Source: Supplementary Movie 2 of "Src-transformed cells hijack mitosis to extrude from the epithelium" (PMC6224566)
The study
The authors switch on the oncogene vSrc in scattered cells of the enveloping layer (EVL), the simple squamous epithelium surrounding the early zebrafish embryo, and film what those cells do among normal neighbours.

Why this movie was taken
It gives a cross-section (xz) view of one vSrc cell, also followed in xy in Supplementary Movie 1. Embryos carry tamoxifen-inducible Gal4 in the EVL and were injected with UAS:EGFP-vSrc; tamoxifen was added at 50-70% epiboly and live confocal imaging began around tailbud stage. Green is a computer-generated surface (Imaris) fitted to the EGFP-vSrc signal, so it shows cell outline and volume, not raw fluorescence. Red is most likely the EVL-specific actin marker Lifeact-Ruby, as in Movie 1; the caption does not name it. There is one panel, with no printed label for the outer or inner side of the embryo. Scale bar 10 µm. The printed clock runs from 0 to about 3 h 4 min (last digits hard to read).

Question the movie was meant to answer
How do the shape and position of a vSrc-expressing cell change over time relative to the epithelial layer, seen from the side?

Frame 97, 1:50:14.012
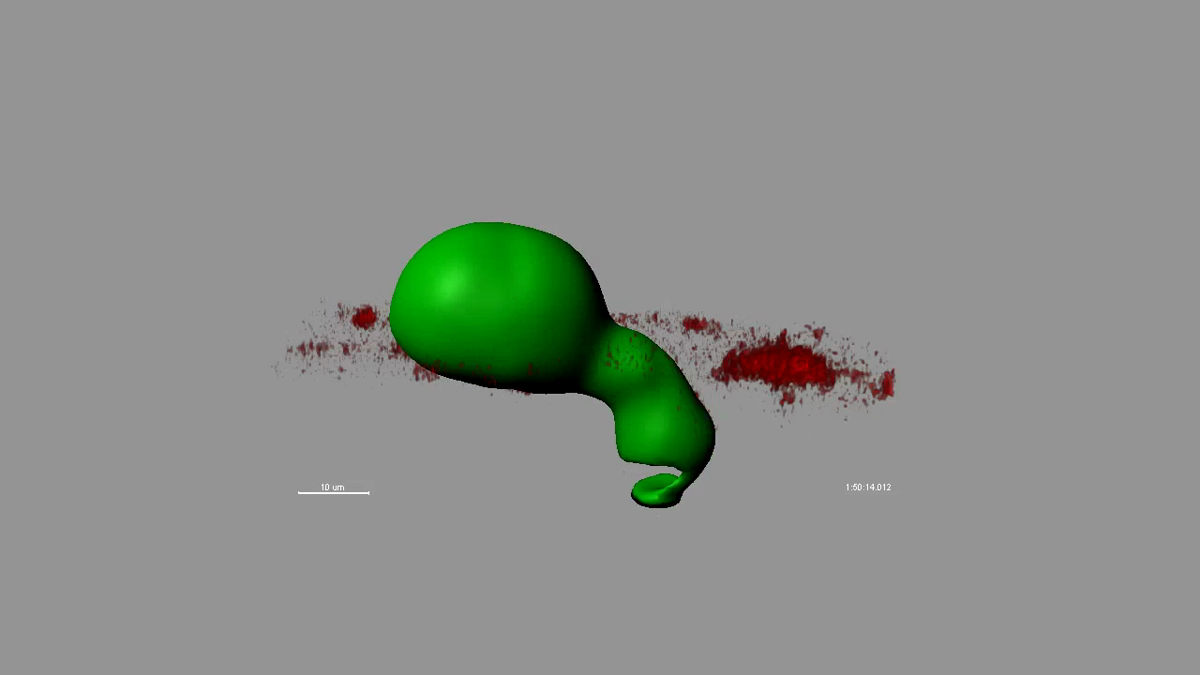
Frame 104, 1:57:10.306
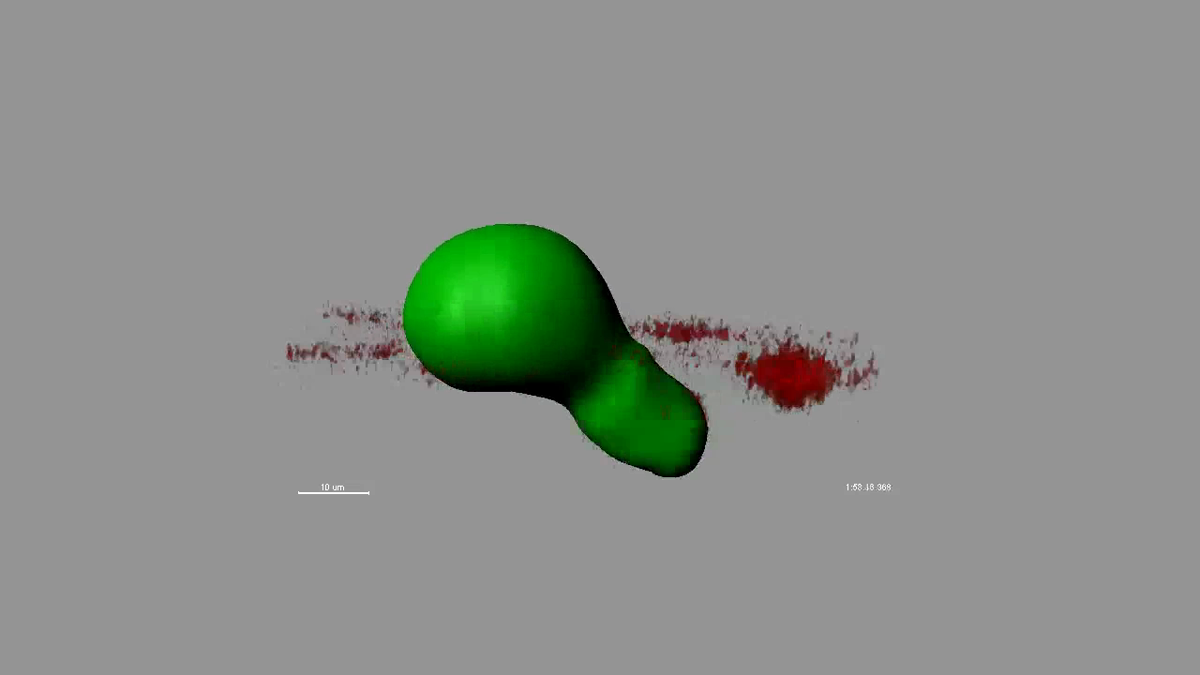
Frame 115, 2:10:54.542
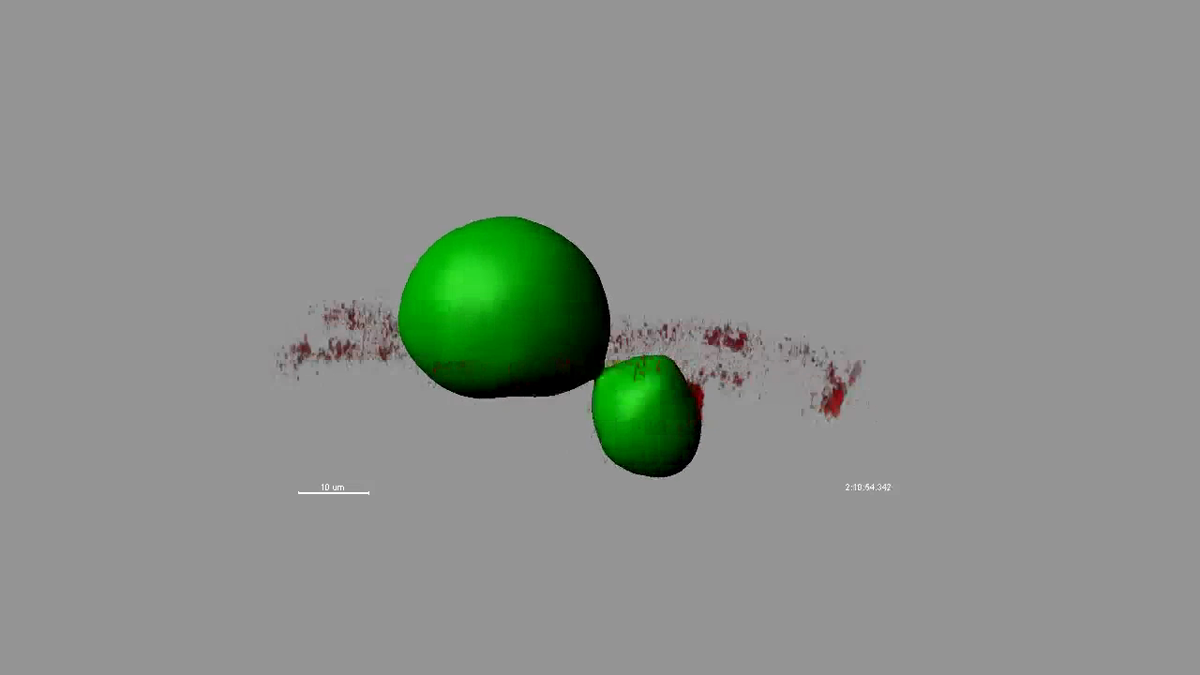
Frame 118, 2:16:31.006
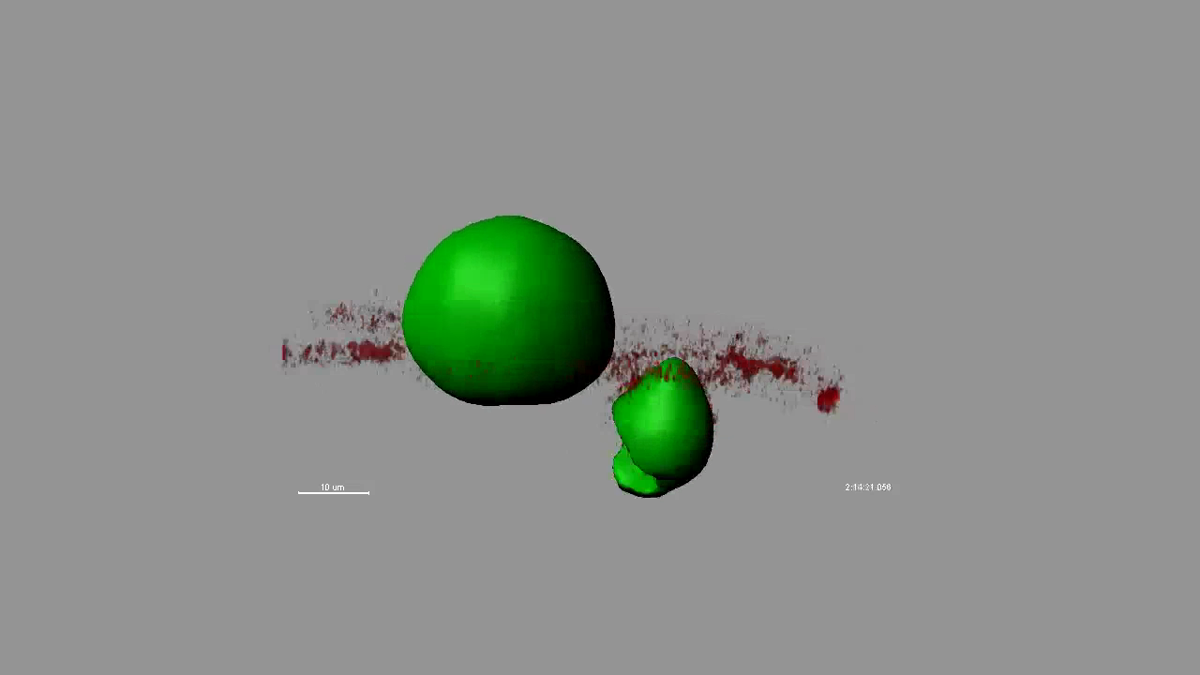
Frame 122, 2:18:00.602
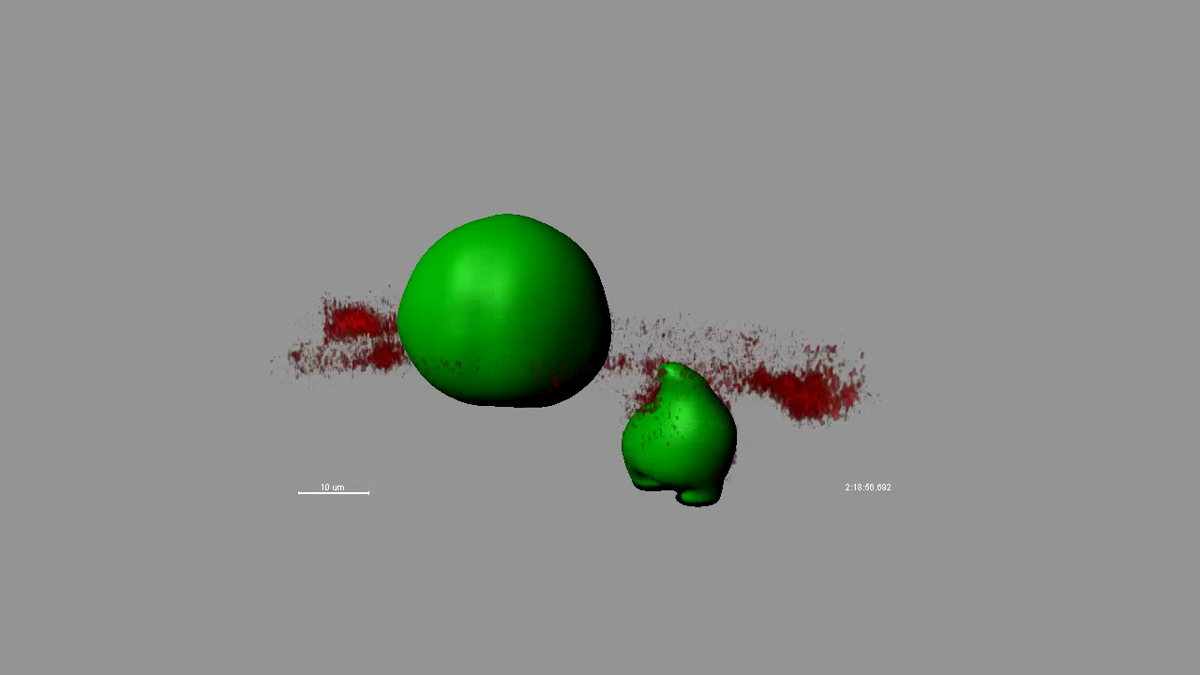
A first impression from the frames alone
The vSrc cell is cut roughly along the plane of the epithelium into a large outer and a small basal body. Seen: a broad neck (frames 104-111) becomes a bare touch at 115 and a clear gap at 118 that never closes again. The outer body is about 30 by 26 µm and the basal one about 15 by 17 µm. Known: planar epithelial divisions normally cut across the sheet and give similar daughters, and classical extrusion pushes out a whole cell. Inference: a cytokinesis-like apparatus was probably engaged in the wrong plane and position, possibly without nuclear division, so the cell leaves the sheet in two pieces. Squeezing by neighbours, or pinch-off of a large bleb, could give the same outline because no ring is resolved here.

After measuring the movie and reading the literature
VSrc cell splits into outer and inner pieces
A cancer-gene-bearing skin cell in a young zebrafish embryo leaves the sheet by being pinched into a large outer piece and a small inner piece; this is the source paper's own main result, although the cut in this movie looks steeply tilted rather than along the sheet.

Untested first: the cell in this movie carries neither an Anillin nor a nuclear marker, so what cuts it is inferred from other cells.

The cut itself is seen. One vSrc cell, standing above the enveloping layer, sends a lobe toward the deep cells and becomes two bodies. The neck falls from about 14 µm at frame 111 to 3 µm at 115, and a gap is present at 116, slightly earlier than the first reader said. It was also narrow earlier, so closure was not steady. The outer body is about 31 by 27 µm; the basal one holds perhaps 13-17% of the volume.

Because green is a fitted surface, I followed the same cell in Movie 1. The lobe grows out of the dome and shares a bright EGFP-vSrc tongue with it until frame 114; raw signal between the bodies drops to tissue level by about frame 122. A thin bridge before that cannot be excluded.

The stated plane needs correcting. The bodies lie along a line about 35 degrees below horizontal, with an actin band sloping 3-4 degrees, so the cut was probably steeply oblique. The paper's own ring tilts to about 80 degrees before separation.

Large splits were seen in two of four bright vSrc cells followed in Movie 1, in the Movie 4 cell and in the vSrc-free Movie 11 cell. In Movie 4 an Anillin ring narrows to the neck and the detached body lacks nuclear-level signal, though the bodies separate only in its last frames. In Movie 5 the nucleus stays in the larger body and only small pieces are shed. Normal division gives two similar daughters. Together with the paper's dominant-negative Anillin and missing spindle, a misplaced cytokinesis-like ring is the best explanation. A bleb pinched without such a ring remains the main rival.

None of this is new. Fig. 1c shows this very cell with both parts marked, and Figs 2, 3 and 9 and Supplementary Figs 3 and 4 address the mechanism. The nearest other paper opened, on KRas cells, describes ring severing with the nucleus going the other way.

One small leftover: in both large splits in Movie 1 a bright EGFP-vSrc bead stays in the basal piece, whereas the paper says the Anillin focus goes to the apical part. Movie 4 shows no such bead, and its nature is unknown.

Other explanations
1. Large bleb pinched off, or squeezing by neighbours, without an Anillin ring: about 12%. For: lobes lengthen and shorten, blebs are common, and neighbours' actin converges between the pieces in the second Movie 1 cell. Against: Anillin at the neck and the dominant-negative result. A bleb cut by the ring would combine both.
2. Ordinary division in a tilted plane: about 3%. Against: unequal pieces, one nucleus in comparable cells, no spindle; not tested in this cell.
3. Two adjacent vSrc cells: about 2%. A reviewer raised it; the lobe grows from the dome and shares a bright tongue in raw EGFP.
4. Surface-fit artefact: about 2%; raw EGFP separates too. Holes in the basal body are probably fitting artefacts.
5. Apoptotic fragmentation: about 1%. The paper reports no cleaved caspase-3 and no effect of XIAP; this dome becomes ragged only after the split.

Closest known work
PMC6224566 (opened; source): same cell, same split, same mechanism. Left as possibly new: only the bead in the basal piece and the small basal share of the example cell.
PMC8664939 (passages opened): KRasV12 zebrafish epidermal cells; an actin ring pinches off the apical membrane and the nucleus leaves with the basal part, the opposite of vSrc; it cites this paper.
PMC10482390 (not opened; search result only): bidirectional extrusion of Xenopus multiciliated cells by two separate mechanisms.
PMC5653239 (not opened; search result only): newborn neurons shed apical membrane by actomyosin abscission.

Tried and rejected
Surface artefact as cause of the gap: rejected with raw Movie 1. Separate basal cell: rejected by continuity. Monotonic closure: not found. Actin-rich bead: not upheld after frame 118 in cell 1. First Movie 4 segmentation merged the two bodies; repeated at three thresholds. First scale-bar step failed and was redone. Basal sizes after frame 125 not used because the fitted surface breaks up.

